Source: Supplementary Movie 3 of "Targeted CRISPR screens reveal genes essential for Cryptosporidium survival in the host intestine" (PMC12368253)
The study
The authors develop a pooled CRISPR knockout method for Cryptosporidium parvum in mice, then use an inducible knockout system (diCRE, in which rapamycin triggers excision of a chosen gene) to study individual genes. One is Cp23, a vaccine candidate antigen of unknown function.

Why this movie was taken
It is one of four movies comparing Cp23-diCRE parasites with and without rapamycin. Here a monolayer of human HCT8 intestinal epithelial cells infected with Cp23-diCRE parasites was treated with rapamycin to excise Cp23; the matching control received DMSO. Live phase contrast imaging, single panel, greyscale, no fluorescent markers, 40X/0.55 NA objective, heated stage at 37 °C, at 18 h post infection, around the end of a round of asexual growth inside host cells. Images were acquired at 25 frames per second; the playback speed of this clip is not stated, and many frames are duplicates. No clock or scale bar is visible in the first and last frames.

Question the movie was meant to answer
How do parasites treated to remove Cp23 behave in and around their host cells at this stage, and do they move, and if so how far?

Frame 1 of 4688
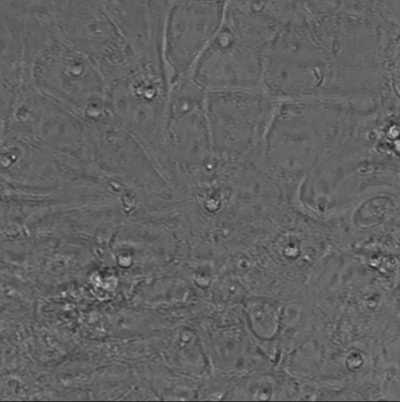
Cryptosporidium parvum is growing in a living monolayer of human HCT8 intestinal cells. The parasite is intracellular but stays outside the host cytoplasm, in a vacuole bulging from the apical surface. Other work shows that in each asexual round, a trophozoite becomes a meront that divides into eight merozoites, about 12.6 h from invasion to egress on average (PMC9015140). These slender cells break out, glide on an actin-myosin motor coupled to surface adhesins, and invade a new host cell. Cp23 is an antigen of the related invasive sporozoites, which shed it while gliding (PMC6938969). Rapamycin should have let diCRE excise its gene, so the movie asks whether merozoites lacking Cp23 still egress and move.

At 18 h, first-round meronts should be mature or already gone. The host layer looks intact, with thin ridges at some cell borders and smooth oval outlines that are probably nuclei. Scattered over it are round, refractile bodies, probably intracellular stages; the central one, with lumpy contents inside a sharp rim, looks most like a mature meront. Without a marker, some could be host vesicles or dying-cell debris, as in the coarse granular patch. A few slender, curved or rod-like bodies lying on host cells have the shape of free merozoites. One frame cannot show whether they move, nor whether any parasite has lost Cp23.

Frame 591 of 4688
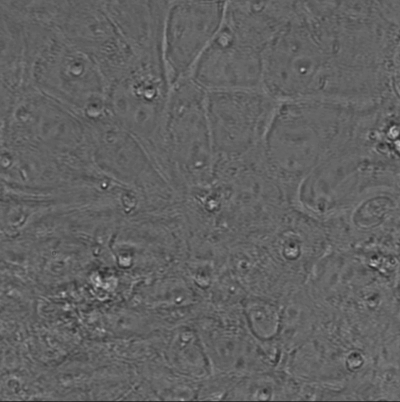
A mature meront opens in this interval, which is the start of egress. The lumpy central body stays rounded inside its rim for most of it while its contents keep rearranging, more than in the other round bodies, as packed merozoites stirring before release would. The rim loses its curve near frame 457, and by frame 497 a slender, straight cell abruptly lies across the breached edge, still touching the rest. No free cell approached that edge, so this is most likely a merozoite springing out as the vacuole and host membrane give way; phase contrast does not resolve those membranes.

The merozoite-like cells that were already free are restless but hardly travel. Near the straight borders, the curved shape is two crossed cells: they separate late, one tipping into a dot about a body length away while the other stays. Rods beside the oval body and beyond the granular patch also alternate between rod and dot near their starting sites, and the dots are most likely the same cells seen end-on. Active motor force on weak adhesion could produce this, as could Brownian rocking. Without the DMSO control, it cannot be assigned to Cp23 loss. The other round bodies stay put.

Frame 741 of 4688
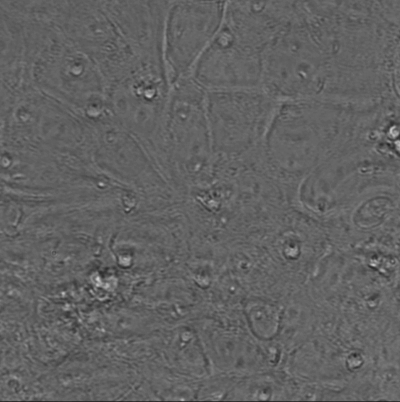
The opened meront is holding its merozoites rather than emptying. The slender projection remains, now lying closer along the body's edge, while bright contents stay packed beside it and part of the rim is still outlined. The vacuole has therefore been breached, but no merozoite has departed. The other large round bodies show no rupture, and the host monolayer remains intact.

Free merozoite-like cells keep reorienting without gliding away. The cell near the straight borders stays dot-like before reappearing as a short rod at the same site, while the one beside the oval body goes from dot to flattened rod and back to a compact form. A third, above the opened meront, becomes a dot and later extends again. This repetition fits cells held loosely or at one end, though phase contrast cannot separate weak motor-driven pivoting from passive rocking.

The rod beyond the granular patch is an exception: it shifts by roughly a body length, mostly early on, while becoming fainter. It could be a slow crawl, or drift of a poorly attached cell moving out of focus.

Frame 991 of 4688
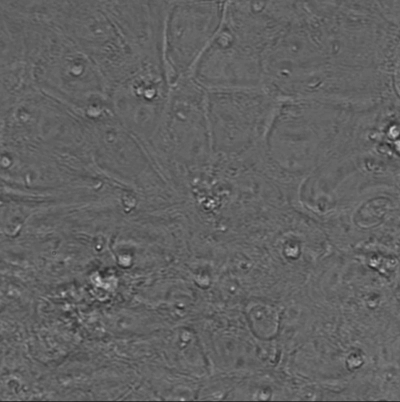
The opened meront is unpacking, and its merozoites are becoming visible as separate cells. It first drew together into a compact clump of short, elongated elements, then opened out late in the interval into bright grains around its edges. Merozoites loosening from one another inside the breached vacuole would look like this. I cannot count eight, and none clearly departs, so the meront is open but not emptied.

Two small bodies flanking the cluster moved gradually about one body length, one toward it and the other away. The approaching one ends close to the cluster's margin, so it is a loose cell coming in rather than a newly released merozoite. Because both went the same way, drift is as plausible as gliding. The cell near the straight borders also shifted by roughly a body length or more while still flipping between rod and dot, so it is not fixed at one point. Other rods merely reoriented, and the remaining rounded bodies stayed put, so sustained gliding remains absent here.

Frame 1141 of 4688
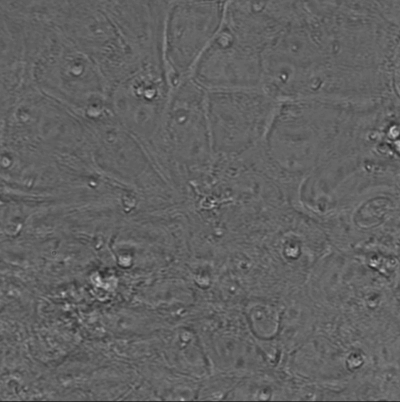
The opened meront now looks like a cluster of merozoites still joined at their bases. Its separate grains gave way early in the interval to slender arms radiating from a shared centre, and the arms then flexed and lay flatter without leaving. The grains were therefore probably merozoites seen end-on. Merozoites held by a residual body, by vacuole remnants or by each other could splay like this after the vacuole has opened. The longest arm is partly borrowed: its tip is the loose cell that had just drifted in from above, now touching a member of the cluster, so its length overstates how far the brood has spread.

The surrounding single cells keep pivoting: those near the straight borders and by the ridge left of the cluster tip from rod to dot, while the one above the granular patch does the reverse. Displacements are at most about a body length. Dispersal after egress looks stalled or slow here, but only the DMSO control could link that to Cp23.

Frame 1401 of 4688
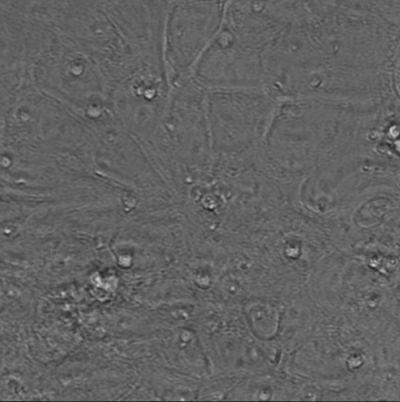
The central cluster has still not dispersed, and its members keep changing posture while held together. Its arms remain splayed through the first half of the interval, then shorten, leaving a rounded core edged with grains. Part of this is merozoites tipping end-on again, and part is the loose cell at the tip of the longest arm losing contact and moving off, so the change looks reversible rather than a step toward release. A small body beside the cluster edges closer by about half a body length, with no sign that it came from it.

Several free cells, including those above the cluster, near the straight borders and at the far left, shift gradually in roughly the same direction by up to about a body length. Medium flow over weakly attached cells could explain that. The cell by the ridge moves against this trend, tipping from dot to rod and settling along the ridge. A short glide or a flip about a changing contact point is therefore plausible, but uniform drift alone is not. Rounded stages and host cells do not visibly change.

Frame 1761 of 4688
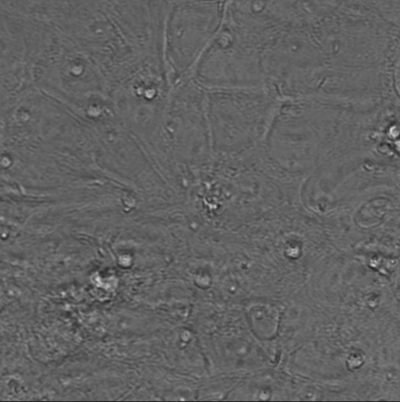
The merozoite-like cells are still turning over in place, and the central cluster remains together. Its members open into short, elongated elements early in the interval, then draw back into a tight group of bright grains at the same site. This second reversal supports cells held at a common base, moving or being rocked, rather than steady dispersal. Late on, one member extends as a rod from the upper margin without leaving.

The small body just below the cluster makes the clearest displacement: it slides steadily sideways by slightly more than a body length, mostly in the second half, and fades. A loose cell lifting off and drifting explains this at least as well as gliding, and it was already separate, so it is not a newly released merozoite.

Elsewhere, the two cells near the straight borders end as thin rods, and one below the large round bodies goes from a bright dot to a rod almost in place. Their lack of travel fits reorientation without productive traction, though passive rocking remains possible. Other rounded stages and the host monolayer do not visibly change.

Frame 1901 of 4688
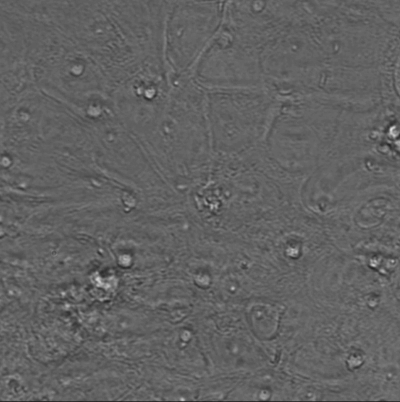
The cluster is opening again without shedding members, while loose cells drift slightly and turn. Its bright, end-on grains give way, mostly in the second half, to short elongated elements around the rim of the same site. This third reversal further supports merozoites held together by a residual body or by each other, with no cell seen leaving.

The small body below the cluster keeps sliding the same way by up to a body length. At least two others, below the large round bodies and in the host cell above the cluster, shift similarly but less. That shared direction strengthens drift or slow medium flow over self-propelled gliding for these cells.

The clearest tumbling is above the small round body below the granular patch: a rod tips to a compact bright form, then lies flat at a new angle, nearly in place. Active pivoting and passive rocking both still fit. Rounded stages and host cells do not visibly change.

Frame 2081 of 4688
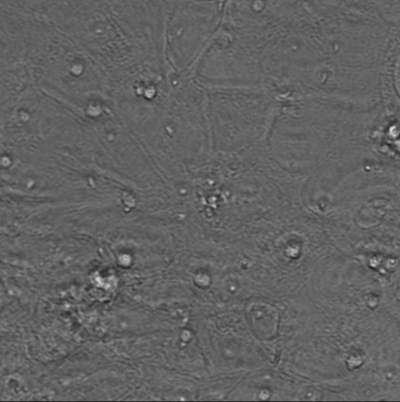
Loose merozoite-like cells are moving in different directions, so the shared medium flow I favoured in the last note cannot explain this interval by itself. The small body below the cluster shifts gradually by about a body length, now obliquely rather than just sideways, and sharpens again. A far-left cell and the ridge cell move toward each other by less than a body length. Independent Brownian wandering of weakly attached cells fits, as do short, unproductive motor-driven slips; no cell makes a sustained glide.

The cluster's elongated members contract again into grains around the same core. One grain at its edge is now more distinct, but remains beside the group, so release is not shown.

The tumbling cell above the small round body passes through a compact crescent, then swings down toward that body. This is probably another pivot, and neither firm contact nor invasion is visible. Rounded stages and host cells do not visibly change.

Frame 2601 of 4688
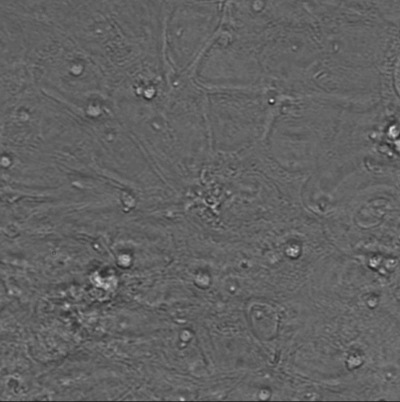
One merozoite has probably come free as the cluster opens into its widest splay so far. The distinct grain at its upper margin stretches into a curved rod, then shifts outward by about a body length and ends clear of the other members. It emerged from the cluster rather than arriving, so this is the first good case of release, although it moves slowly and stops nearby, more like slipping loose than gliding away. Its change of shape supports the view that grains are merozoites seen end-on. The remaining grains lengthen early in the interval and radiate loosely by the end; earlier splays reversed. The small body beside the cluster moves obliquely to its margin, so it may be joining.

Several loose cells, including those higher above the cluster, below it and by the ridge, again shift in one shared direction by about a body length. The far-left cell travels perhaps twice that. Slow flow plus Brownian wandering fits better than gliding, though weak motor-driven slips remain possible.

The rod by the granular patch tips upright midway and stays dot-like, while one near the straight borders does so late, also shifting about a body length. Other rounded stages and host cells do not visibly change.

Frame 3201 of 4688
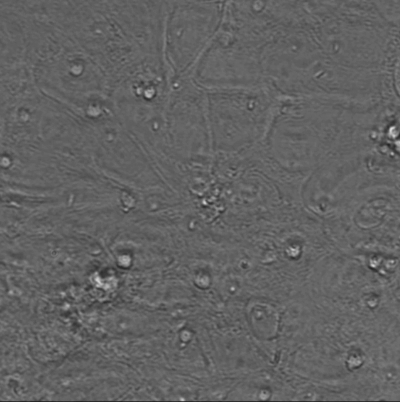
A second cell has moved off the cluster's margin, although most members stay. Early in the interval this cell becomes a distinct bright dot, then shifts outward by about a body length and tips into a short rod outside the group. It could be a merozoite slipping its tether, but the small body that approached this margin earlier could simply be leaving again. The cell that slipped off the upper margin stays just above the group as a flat crescent. The remaining members are elongated and loosely spread, so this splay has not reversed as earlier ones did.

A second loose cell beside the cluster moves away in another direction and fades, the one near the straight borders shifts sideways by one to two body lengths, and the far-left cell flips repeatedly between rod and dot while moving about one. These diverging paths weaken my last note's shared flow, leaving Brownian wandering or unproductive motor slips. The cell near the small round body by the granular patch only tips flat. None glides persistently; other rounded stages and host cells do not visibly change.

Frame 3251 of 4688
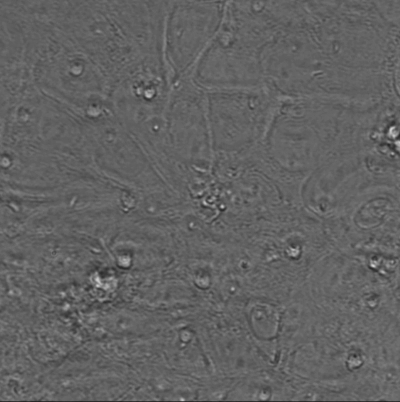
The merozoite-like cells keep tilting and turning with almost no travel over this short interval, so reorientation still outpaces displacement. At the cluster's outer margin, one elongated member draws into a bright, distinct dot about midway and stays that way. It has probably tipped end-on, while a neighbouring rod still lies along the lower edge. The cluster is therefore changing member by member rather than contracting as a whole, which suits cells that pivot independently on a shared attachment. None leaves.

The small body just below the cluster remains separate, neither rejoining nor gliding off, so its origin is still unresolved. A rod just above the cluster becomes sharper and flatter, the rod in the host cell beyond the straight borders swings to a shallower angle, and the far-left cell turns oblique, all nearly in place. These unmatched turns argue against a common flow rotating them, but not against Brownian rocking. Rounded stages and host cells do not visibly change.

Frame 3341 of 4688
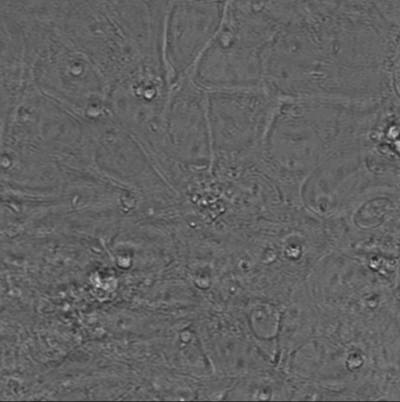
The small body below the cluster now shows itself to be a merozoite-shaped cell that turns over without going anywhere. It opens from a dot into a crescent, lies flat as a curved rod midway, then tips back to a bright dot late, all within about half a body length of its start. This complete cycle strongly supports reading dots as slender cells seen end-on. A cell pivoting on a local contact would do this, whether driven by weak motor force or rocked by Brownian motion. It still shows no link to the cluster.

The cluster's members again turn singly: the rod along its lower edge shortens, the bright grain beside it dims, and a grain on the opposite margin brightens late. None leaves. The cell in the host cell above changes from a dot to a faint short rod near its original site. Reorientation without traction therefore continues; rounded stages and host cells do not visibly change.

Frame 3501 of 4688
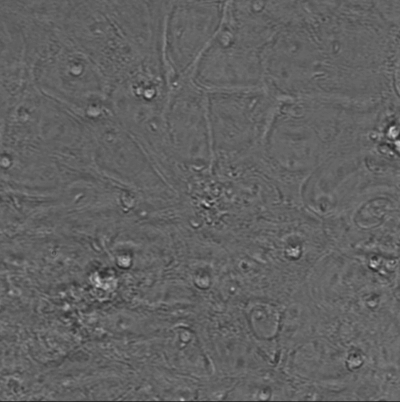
The free merozoite-like cells are still reorienting far more than they travel. The cell left of the ridge swings smoothly from a steep to an oblique angle, nearly in place. The small body below the cluster opens from a dot into a crescent again, with little net shift, so the cycle in my last note repeats.

Two cells do move: the dot-like one by the ridge slips away from the cluster by roughly a body length, mostly in the second half, while the one beside the lumpy round body moves a similar distance, flattening and fading. Their broadly shared direction allows slight drift, but it cannot explain the separate pivots; Brownian wandering or weak motor slips with poor traction remain possible.

The cluster's grains lose sharpness while short, curved members reappear along its lower edge, suggesting that some have tipped flat. I see none depart, so egress still looks incomplete. A dot sharpens at the host border junction, either a cell tipping upright or one coming into focus. Rounded stages and host cells do not visibly change.

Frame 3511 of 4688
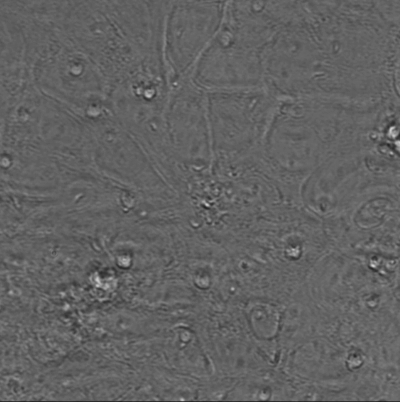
The parasites and host cells do not visibly change over these ten frames. The merozoite-like cell left of the ridge keeps its oblique angle, the dot-like cell by the ridge stays beside the rounded body, and the central cluster holds the same arrangement of grains and short curved members.

This means only that the pivots and small displacements described earlier take longer than this brief step. It does not show that the cells have stopped moving or become firmly attached. Because many frames in this clip are duplicates, the two images may record nearly the same instant, so the lack of jitter cannot be used against Brownian rocking or in favour of motor-driven turning. No cell glides, leaves the cluster or enters a host cell here.

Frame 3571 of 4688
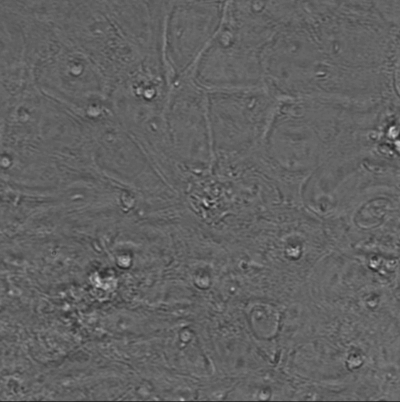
The small crescent-shaped cell below the cluster has met the cluster's margin, showing that a loose cell can come in as well as slip out. It thins and shifts inward by about half to one body length early in the interval, and by midway I can no longer tell it from the elongated members along that edge. It has probably touched or overlapped them, without proof of reattachment. Several lower-edge members then lie flatter and clearer, so the cluster opens on one side only, and no cell is seen leaving. The weak case for shedding in my earlier note therefore stays weak.

Elsewhere, the cell left of the ridge swings from oblique to nearly flat in place. The one above the small round body below the granular patch loses its arched outline by midway, leaving a compact spot at that body's edge, probably by tipping upright. Invasion is not shown. Brownian rocking or poorly productive motor force still fits both, and nothing glides. Host cells do not visibly change.

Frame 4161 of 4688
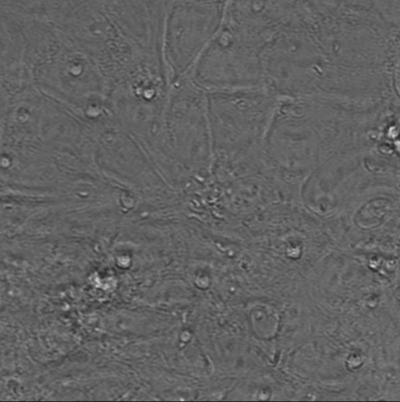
A merozoite leaves the cluster and travels, the clearest sustained movement so far. Early in the interval a slender member at the margin stretches outward, lets go by about frame 3729, and sweeps around below the cluster along a curved path, lying mostly along its direction of travel and bending as it turns. It covers about three body lengths in some 64 frames, then turns again and ends about four body lengths from where it began. Tracked loose cells never moved as much as a body length in that many frames, so drift or Brownian wandering is a poor explanation and motor-driven gliding is likely. If this parasite has lost Cp23, gliding is not abolished, but excision is not shown here.

A second slender cell approaches more slowly from beside the dark round body, and the two end almost touching. The remaining cluster members finish elongated and loosely spread, and the cell that slipped off earlier settles back toward the upper margin.

The cell above the small round body below the granular patch reappears as a rod, sweeps from one oblique angle to another and ends upright, nearly in place. It had therefore tipped rather than invaded. The far-left cell and one near the straight borders each shift by about a body length; another beyond the borders only turns. Host cells do not visibly change.

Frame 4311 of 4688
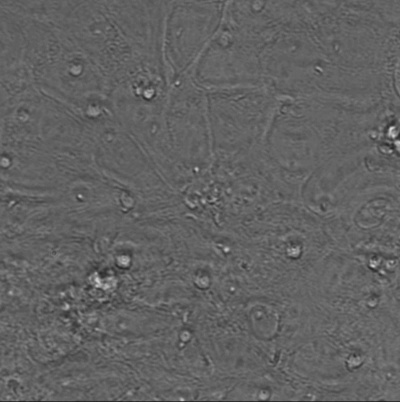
The merozoite-like cell above the cluster has moved outward again, so it is a loose cell that had come to rest against the upper margin rather than a new release. It begins as a short rod against the edge, tips upright from midway, and ends as a bright dot slightly less than a body length farther out. It wanders in and out without gliding away. The members still in the cluster keep their loose spread, one on the lower edge hanging more steeply outward, so wholesale dispersal has not followed the single departure in the last interval.

The cell that glided out and its partner below the cluster draw closer until they overlap, while the rod dims and the other stays bright. They stay together without travelling, so the glide has not resumed; contact or weak sticking may hold them, though overlap in projection would look the same.

The cell left of the ridge and one beyond the straight borders tip from rod to dot almost in place. The small body by the ridge slips under a body length away from the cluster and fades, consistent with drift. Nothing glides persistently in this interval, and rounded stages and host cells do not visibly change.

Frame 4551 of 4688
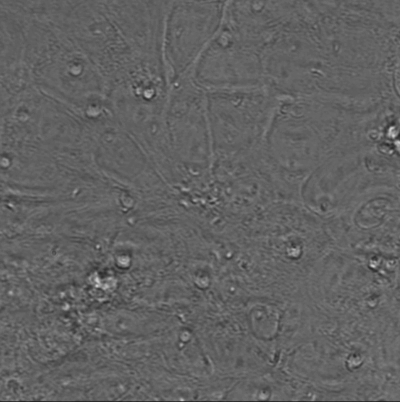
The loose merozoite-like cells below the cluster have come apart again, so their earlier overlap was a passing encounter rather than lasting adhesion. They form one flattened, bent outline early on, then separate from midway into a rod and a bright dot about a body length apart. Neither resumes gliding; Brownian wandering with weak sticking fits.

The cluster is thinning at its edge. In the second half a member on the side toward the ridge works outward, first as a dot and then as a rod lying end to end with another, still close to the group. The loose cell above the upper margin tips from dot back to rod almost in place and goes no farther. A crescent at the lower margin creeps about a body length along the edge while the members spread more loosely; slipping attachments or a loose neighbour could explain this.

The cell above the small round body goes from rod to dot to rod at a new angle, and the one left of the ridge flattens similarly. A bright dot appears by the granular patch midway, perhaps tipped upright or settling into focus. Rounded stages and host cells do not visibly change.

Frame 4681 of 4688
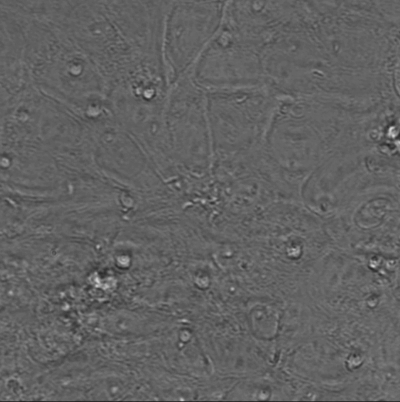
As the clip ends, the cluster is still losing cells at its edge, while most merozoite-like cells keep turning in place. Two rods on the side toward the ridge, lying end to end, move outward together by about a body length and finish with a gap between them and the rest. They are probably released merozoites, but they slip rather than glide. Several remaining members lengthen from grains into rods early in the interval.

The cell left of the ridge swings from oblique to steep almost at once, then holds that angle. The one above the small round body goes from rod to compact spot to flat rod. Below the cluster, the bent cell straightens while its partner dims, neither travelling. The dot at the border junction disappears midway, by tilting or leaving focus.

Across the movie, one meront opened and its merozoites came apart slowly, with several cells slipping a short way and only one making a clear glide of several body lengths. Loose cells mostly drifted, some by five or more body lengths in total but slowly, and none was seen to invade. Poor traction after Cp23 loss could explain this, but the single glide shows that movement is possible. Only the DMSO control, plus confirmed excision, can separate Cp23's role from normal behaviour.

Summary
*Cryptosporidium* merozoites form inside meronts at the host cell surface. From other work, they break out, glide on an actin-myosin motor and invade new cells. Here, at 18 h post infection, slender merozoite-like cells already lay on an intact HCT8 monolayer at frame 1, and a rounded central meront had contents that stirred before it opened. Its rim flattened near frame 457 and a slender merozoite sprang across the breached edge by 497, so egress began on camera. The brood then came apart slowly: grains by 991, splayed arms by 1141, and repeated tightening and reopening between 1401 and 2601. One cell slipped off the upper margin by 2601 and another left a margin by 3201, though that one may have been a visitor. From about 3673 to 3905 one merozoite let go and swept around below the cluster along a curved path. Two more slipped clear by 4681, while several members stayed. Other rounded bodies did not rupture and no invasion was seen. The file holds only about 450 distinct images among 4688 frames, so elapsed time is unknown.

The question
Yes, parasites in this rapamycin-treated culture egress and move, but dispersal is slow and gliding is rare. The one clear glide covered about three body lengths in 64 frames and ended about four from its start; seven tracked loose cells never exceeded a body length in 64 frames. Those cells mostly turned in place and drifted. Five of the seven went toward the same side, the farthest by about five and seven body lengths in total, which suits slow flow plus wandering. In the DMSO movies (Supplementary Movies 1 and 2), several merozoites leave by multiple body lengths soon after the meront opens, although a few also stay behind. In the other rapamycin movie (4), most of the brood again lingers, with one or two cells moving off. This fits poorer motility or release after Cp23 loss, but it is one egress per movie, excision is not shown, and the movies' time scales may differ.

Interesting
First, one merozoite glided long after the meront opened (3673 to 3905), while its siblings barely moved. It may have escaped excision, or retained Cp23 protein, or Cp23 may help gliding without being essential. I am confident of the movement, not of the reason. Staining Cp23 in the same cell after imaging would separate these.

Second, the cluster opens and closes without dispersing (991 to 2601). Merozoites may stay tethered to a residual body or to each other, and the few that remain in DMSO suggest some tethering is normal. Counting merozoites left at the site at fixed times after opening, over many meronts in both treatments, would test whether Cp23 loss prolongs it.

Third, neighbouring cells pivot independently, often nearly in place (3251, 3341, 4681). This could be motor activity without traction, or passive rocking; I cannot choose. Tracking angle and displacement with and without an actin inhibitor, against killed merozoites, would separate them.

